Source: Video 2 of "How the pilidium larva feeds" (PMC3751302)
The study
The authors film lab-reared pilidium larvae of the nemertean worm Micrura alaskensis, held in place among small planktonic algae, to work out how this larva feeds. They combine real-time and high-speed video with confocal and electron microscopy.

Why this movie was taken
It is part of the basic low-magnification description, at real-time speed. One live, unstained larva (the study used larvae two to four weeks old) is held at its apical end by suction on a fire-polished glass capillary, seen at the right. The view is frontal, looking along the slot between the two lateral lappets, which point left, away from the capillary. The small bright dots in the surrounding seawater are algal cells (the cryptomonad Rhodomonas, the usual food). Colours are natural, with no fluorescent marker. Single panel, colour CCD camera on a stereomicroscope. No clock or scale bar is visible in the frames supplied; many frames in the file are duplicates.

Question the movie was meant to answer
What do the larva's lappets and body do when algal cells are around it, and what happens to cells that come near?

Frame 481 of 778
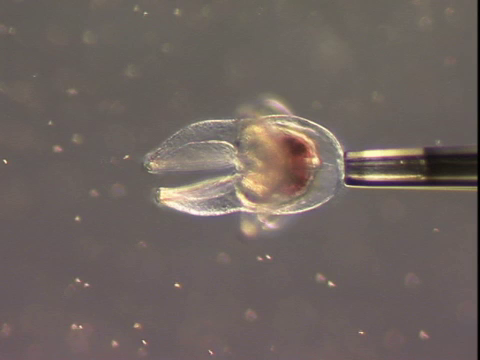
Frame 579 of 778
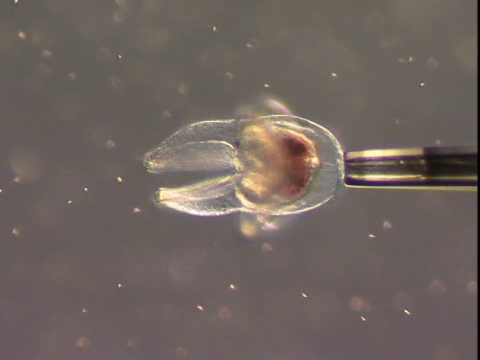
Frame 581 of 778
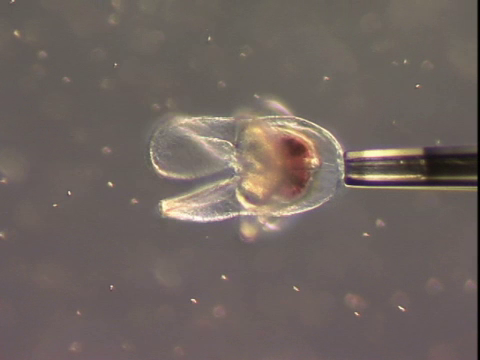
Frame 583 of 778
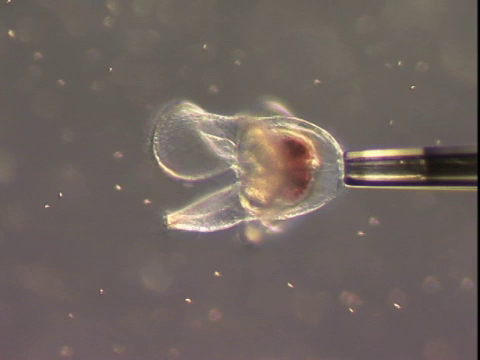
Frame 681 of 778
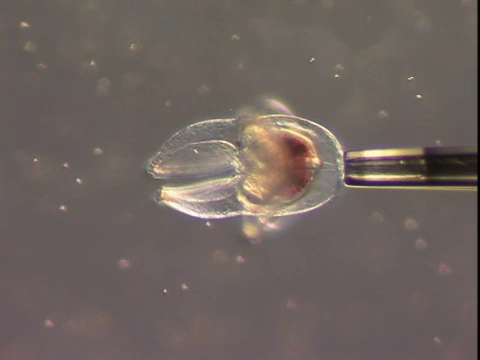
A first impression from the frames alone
Whole-body retraction toward the apex accompanies the closure that caught two algae. Seen: at 599 the gut lies nearer the held apex, both lappets are short, and the out-of-focus lobe projections have shifted apically, one clearly. This partly persists at 621 and relaxes by about 643-681. The other closures shown (67, 244, 289) displace gut and lobes far less, though their briefest stages may fall between sheet frames. Inference: the apical strand and body-wall muscles may be recruited as a distinct, swallow-like phase, not only the lappet muscles. Alternatively this is simply the largest contraction of one graded response.

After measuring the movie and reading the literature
Larva's body shortens during big food gulps
In all 4 large gulps of one tethered ribbon-worm larva, whether or not an alga was seen to be caught, the gut moved briefly toward the held tip; the largest move built up in steps as two algae were swept in, which looks more like added-up gulps than a separate swallowing movement.

First, what could not be tested: no muscle recording, no strand cutting, no untethered larva, and no second view of this animal to separate contraction from tilt. One test went against a pure retraction: in the side view of Additional file 3 the stomach rotates 3-13 degrees about the tether without coming closer to the capillary.

When this pilidium snaps at algae, more than the lappets moves. Tracking every supplied frame, the gut and two blurred lobes shift toward the held apex in 4 of 4 large flares, with the capillary fixed to within 0.42 px. The first reader was right that the flare from 579 is the largest: gut apex 9.5 px against 4.2, 4.1 and 2.75 px, peaking at 607-609 and nearly recovered by 643-681. The lower lobe moves about 26 px and recovers more slowly.

The proposed meaning, a separate swallow-like phase using the apical strand, is not supported. Flare 1 caught an alga (Fig 1F); flare 2 shows no capture, two algae staying outside; their gut shifts are equal. A small twitch near 505 has none. The large flare is better read as gulps run together: one alga appears in the vestibule by about 589-591, another crosses the slot by about 603, and the gut climbs in pulses to 4.3 px at 593 and 9.3 px at 605. Rising peaks appear in 3 of 3 closely repeated sequences: this flare, a two-cell clip in Additional file 4 (6.2 then 11.3 px) and the triple flick in Additional file 3 (4.6, 5.9, 7.8 px; mostly rotation).

Against the adding-up reading, a single-cell clip in Additional file 4 reaches 12.3 px, so flare 4 could be one strong contraction. Across that movie the gut moves toward the capillary in 5 of 6 clips, two of them with poor template matches. Body width is weak evidence: the wall bulges at one level and hardly at another.

On the strand, in the one side-view clip examined closely the lower strand is straight at rest and bows during capture, suggesting slack; a second strand stays straight, and those in the main movie are too short to judge. That body-wall or funnel muscles do the work is inference.

The paper describes body deformation, a whole-animal response and multi-part captures, and its figures show contracted animals; it neither mentions nor plots gut displacement. The retractor muscle is known anatomy (PMC3014920). What remains new is a modest measurement, mainly from one tethered larva.

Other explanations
1) Distinct swallow-like phase with the apical strand recruited (about 0.1). For: largest in the two-alga flare. Against: similar shift in a flare with no visible capture; no separate onset in flares 1-3; in 1 of 1 side-view segments examined closely for this (Additional file 4, E) the lower apical strand is straight at 1561-1593 and bowed at 1653-1757, as a slack strand would be. Not excluded: a second short strand there stays straight, and the main-movie strands are straight and too short to judge.
2) Tilt about the tether, seen as foreshortening (about 0.2 as the main cause, likely contributor). For: in Additional file 3 the stomach radius changes by +0.7 to +2.9 px while it rotates 3-13 degrees; the posterior lobe likewise does not approach; the two lobes in the main movie move unequally. Against: the disc shortens by up to 7 px and the anterior lobe by up to 10 px in the triple flick (though the anterior lobe lengthens 4.9 px at 551); and the strand bows in segment E.
3) Slippage at the capillary: rejected, at most 0.42 px and fully reversible.
4) Focus or template error: unlikely for the main movie, since several landmarks agree and the shift is seen by eye.

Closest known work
PMC3751302 (opened), the nearest: same movies and gulps, whole-animal response and multi-part captures described; what is left as new is only the measured gut and lobe shift, its presence in a flare without visible capture, its stepwise rise, and the bowed strand. PMC3014920 (opened by keyword): names the muscle-retractor of the apical organ crossing the blastocoel in this species, the likely identity of the strand; no feeding movement in the passages returned. PMC3670813 (opened by keyword): pilidium nerve net and oral nerve ring, a possible substrate; no movement data in those passages. PMC4017827 (opened): no match for muscle, retract or contract. PMC3658900 (abstract only): muscles of the actinotroch, a comparable larva; does not test this.

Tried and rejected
Mouth-region template (NCC 0.26-0.43 in flares), lappet-tip templates and buccal-edge template: unreliable, not used. First lobe search window saturated in flare 4 and was widened. Body width: noisy, little change at x=300, kept only as weak evidence. Side-view distance test: stomach did not approach the capillary in Additional file 3, which goes against pure retraction. Segment E stomach track saturates at the search limit. The fade at 171-187 lies between flares 1 and 2 and touches neither. Frame rate not established; times are file frames. Whether flare 3 caught a cell is undecided.

